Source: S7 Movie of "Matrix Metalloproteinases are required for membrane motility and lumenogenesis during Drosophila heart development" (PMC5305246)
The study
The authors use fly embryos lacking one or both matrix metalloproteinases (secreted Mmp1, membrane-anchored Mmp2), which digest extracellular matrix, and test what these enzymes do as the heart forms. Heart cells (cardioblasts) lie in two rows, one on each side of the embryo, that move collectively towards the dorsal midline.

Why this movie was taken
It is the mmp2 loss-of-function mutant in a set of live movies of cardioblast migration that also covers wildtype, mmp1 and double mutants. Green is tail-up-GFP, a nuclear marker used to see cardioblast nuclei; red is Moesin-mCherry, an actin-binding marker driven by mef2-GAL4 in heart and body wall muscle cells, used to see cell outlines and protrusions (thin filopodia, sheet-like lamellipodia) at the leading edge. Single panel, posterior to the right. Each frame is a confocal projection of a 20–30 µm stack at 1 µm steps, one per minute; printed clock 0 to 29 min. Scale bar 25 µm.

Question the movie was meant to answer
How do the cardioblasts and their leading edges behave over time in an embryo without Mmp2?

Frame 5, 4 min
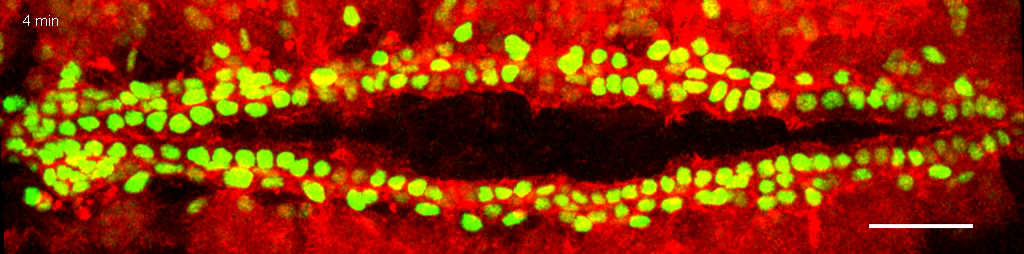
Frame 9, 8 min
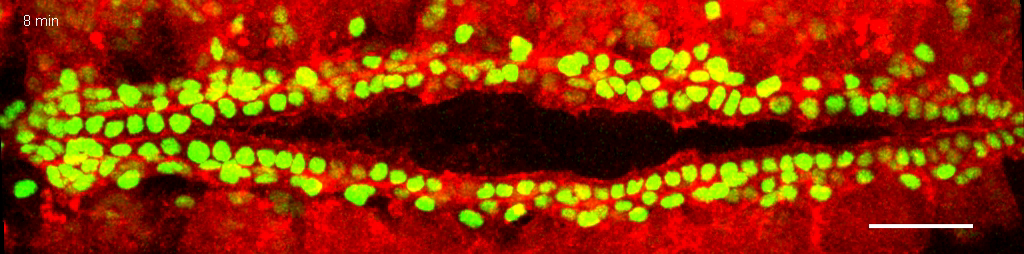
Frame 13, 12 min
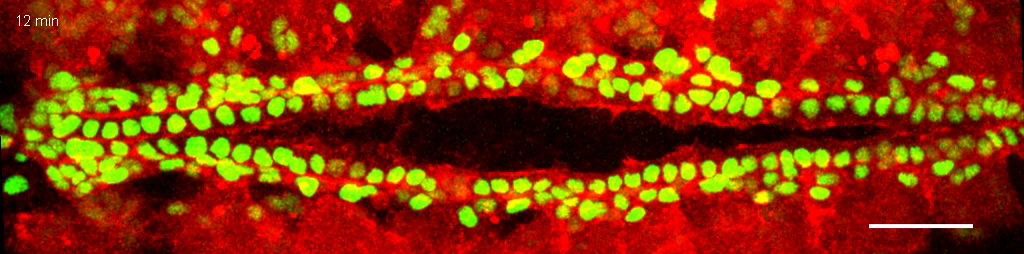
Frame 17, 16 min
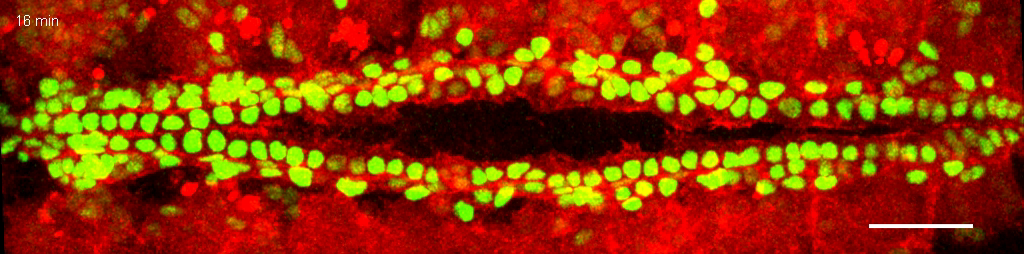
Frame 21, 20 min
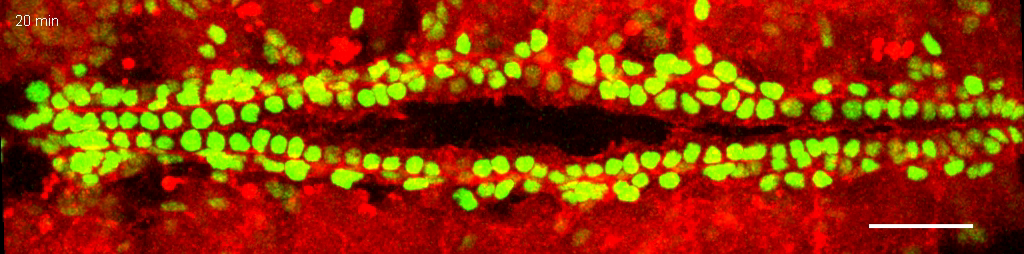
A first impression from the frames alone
Protrusive sites on the two rows face each other for minutes before the neck contact forms. Frames: spike clusters appear on the lower-drawn row at 1-2 min and on the row opposite at about 4 min. At 7 min pointed protrusions from both rows face each other across the slit, and at 10-12 min both margins form peaks aimed at nearly the same point. Moesin spans this site from 16 min and still does at 28 min. Inference: the lasting contact may form at a pre-matched site, through cell-type-specific filopodia, a guidance cue or a tether too thin or unlabelled to see. Selective filopodial matching of cardioblasts is known. What is notable is that facing activity precedes contact by about ten minutes without Mmp2. The same local narrowness could also draw attention to chance facing spikes.

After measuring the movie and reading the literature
Facing bulges mark where heart rows first join
In one fly embryo lacking Mmp2, the two rows of heart cells bulged towards each other at one spot about 15 minutes before they touched there, but the thin spikes on the bulges came and went and faced each other no more often than chance, and what sets the spot is untested.

What cannot be tested comes first. The movie is a projection of one mmp2 embryo, without cell-type or amnioserosa label, so depth, identity, tethers and replication are out of reach. The test of the central claim, that spikes on the two rows face each other more than chance, came out against it (0.33 against 0.31, p=0.27).

The event itself is there. From the first frames both margins bulge towards each other at x about 670. Spikes appear on the lower row at 1-2 min, on the upper at 4, on both at 7 and 10-12 min. The gap falls from 41 px to 1 px at 16 min and that region stays bridged, while the stretch just behind closes 9-11 min later or not at all.

What persists is the bulge, not the spike. Fine margin detail is lost within 1-2 min; broad shape still correlates after ten. Tips are sometimes opposite, sometimes one or two cells apart. Broad bulges do coincide beyond shuffle (p<0.01), though the null is weak, and they partly follow the nuclear rows. Of five early facing sites three closed and two did not.

Does the bulge or simple closeness decide the site? Along the whole row, initial gap predicts contact time and facing adds nothing. Within the posterior part the answer reverses: gap does not predict contact under two of three criteria, and facing does modestly (partial rho -0.34 to -0.43, shift p 0.00-0.13). I therefore hold the plain account, contact at a pre-existing local narrow point finished by short-lived protrusions, at only about 50%.

The mutant is probably not special. By eye, wildtype and Mmp2-overexpressing embryos also make local contacts leaving a slit, but the wildtype contact was not detected as a facing site and wildtype facing is at chance. The mmp1 embryo had seven facing sites and no contact.

The paper shows that protrusions increase near the midline, mediate contralateral adhesion and are fewer in mmp2; it does not score facing. Its RNAi still has spikes on one row only, and most mmp2 cross-sections end without contact, so the bridge may not last. Filopodial partner matching over minutes is known, as is matching before fusion in dorsal closure. What remains is one embryo's early, broad facing bulge.

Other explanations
(a) Facing protrusion or partner matching sets the site independently of width: about 25%. For: the posterior partial correlations above; broad facing p<0.01. Against: spike facing at chance; 2 of 5 facing sites did not close; result depends on the contact criterion. The cell-type (Tin/Svp) version is untested: the upper bulge lies under a dimmer nuclear pair (x 660, 680), but GFP does not significantly predict protrusion (r=-0.38, p=0.06 upper; -0.06, p=0.85 lower; sign reversed, 0.43, in the wildtype upper row) and does not match across rows beyond shuffle (r=0.47, p=0.27). I found no source that tup-GFP dimness marks Svp cells.
(b) Chance facing, noticed because the slit is narrow: about 15% for the whole event, and the best account of individual spikes (p=0.27).
(c) Unlabelled tether, amnioserosa or ectoderm pulling both rows: about 10%. For: an abrupt step in both margins at the same x. Amnioserosa is not labelled; no strand resolved before 13-15 min. Untestable here.
(d) Projection overlap of protrusions at different depths: cannot be tested before contact; a bridge to 29 min argues against it afterwards but does not prove adhesion.

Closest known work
Nearest: PMC11947472 (passages opened): cardioblasts in a 4-2 Tin/Svp pattern align with contralateral partners through filopodia (Fas3, Ten-m), binding 1-5 min in about 30 min of alignment. Same: filopodia facing partners before stable adhesion, same time scale. Differs: wildtype and adhesion mutants, not mmp2; no single early contact site. Left as new: only that, in one mmp2 embryo, broad bulges faced each other about 15 min before a local contact.
PMC3305622 (opened): same lab and markers; wildtype protrusions contact contralateral partners, reduced in integrin mutants; no facing-site timing.
PMC6469929 (opened): dorsal closure flanks become matched in geometry well before fusion; ectoderm, not heart.
PMC7259718 (opened): leading-edge filopodia and exact 4+2 pairing. PMC13227416 (opened): cyclic steps of cardioblasts; no protrusion matching. The primary study cited as ref. 29 in PMC11947472 was not found, so not read.

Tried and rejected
Margin cross-correlation (zero lag not exceptional) and spike coincidence (chance) as evidence of matching. tup-GFP dimness as cell-type proxy. Shared segmental spacing: upper row peak 125 px (r=0.45), lower 162 px (r=0.15). "Initial width alone decides the site": holds along the whole axis, fails within the posterior part of mmp2. "Facing predicts contact in all movies": fails, partial has the wrong sign in mef2>Mmp2 and depends on criterion in wildtype. S8 and S9 margin tracing unusable. NOT RUNNABLE: depth of the facing protrusions, cell identity, amnioserosa tether, replicate mmp2 embryos in this marker set.

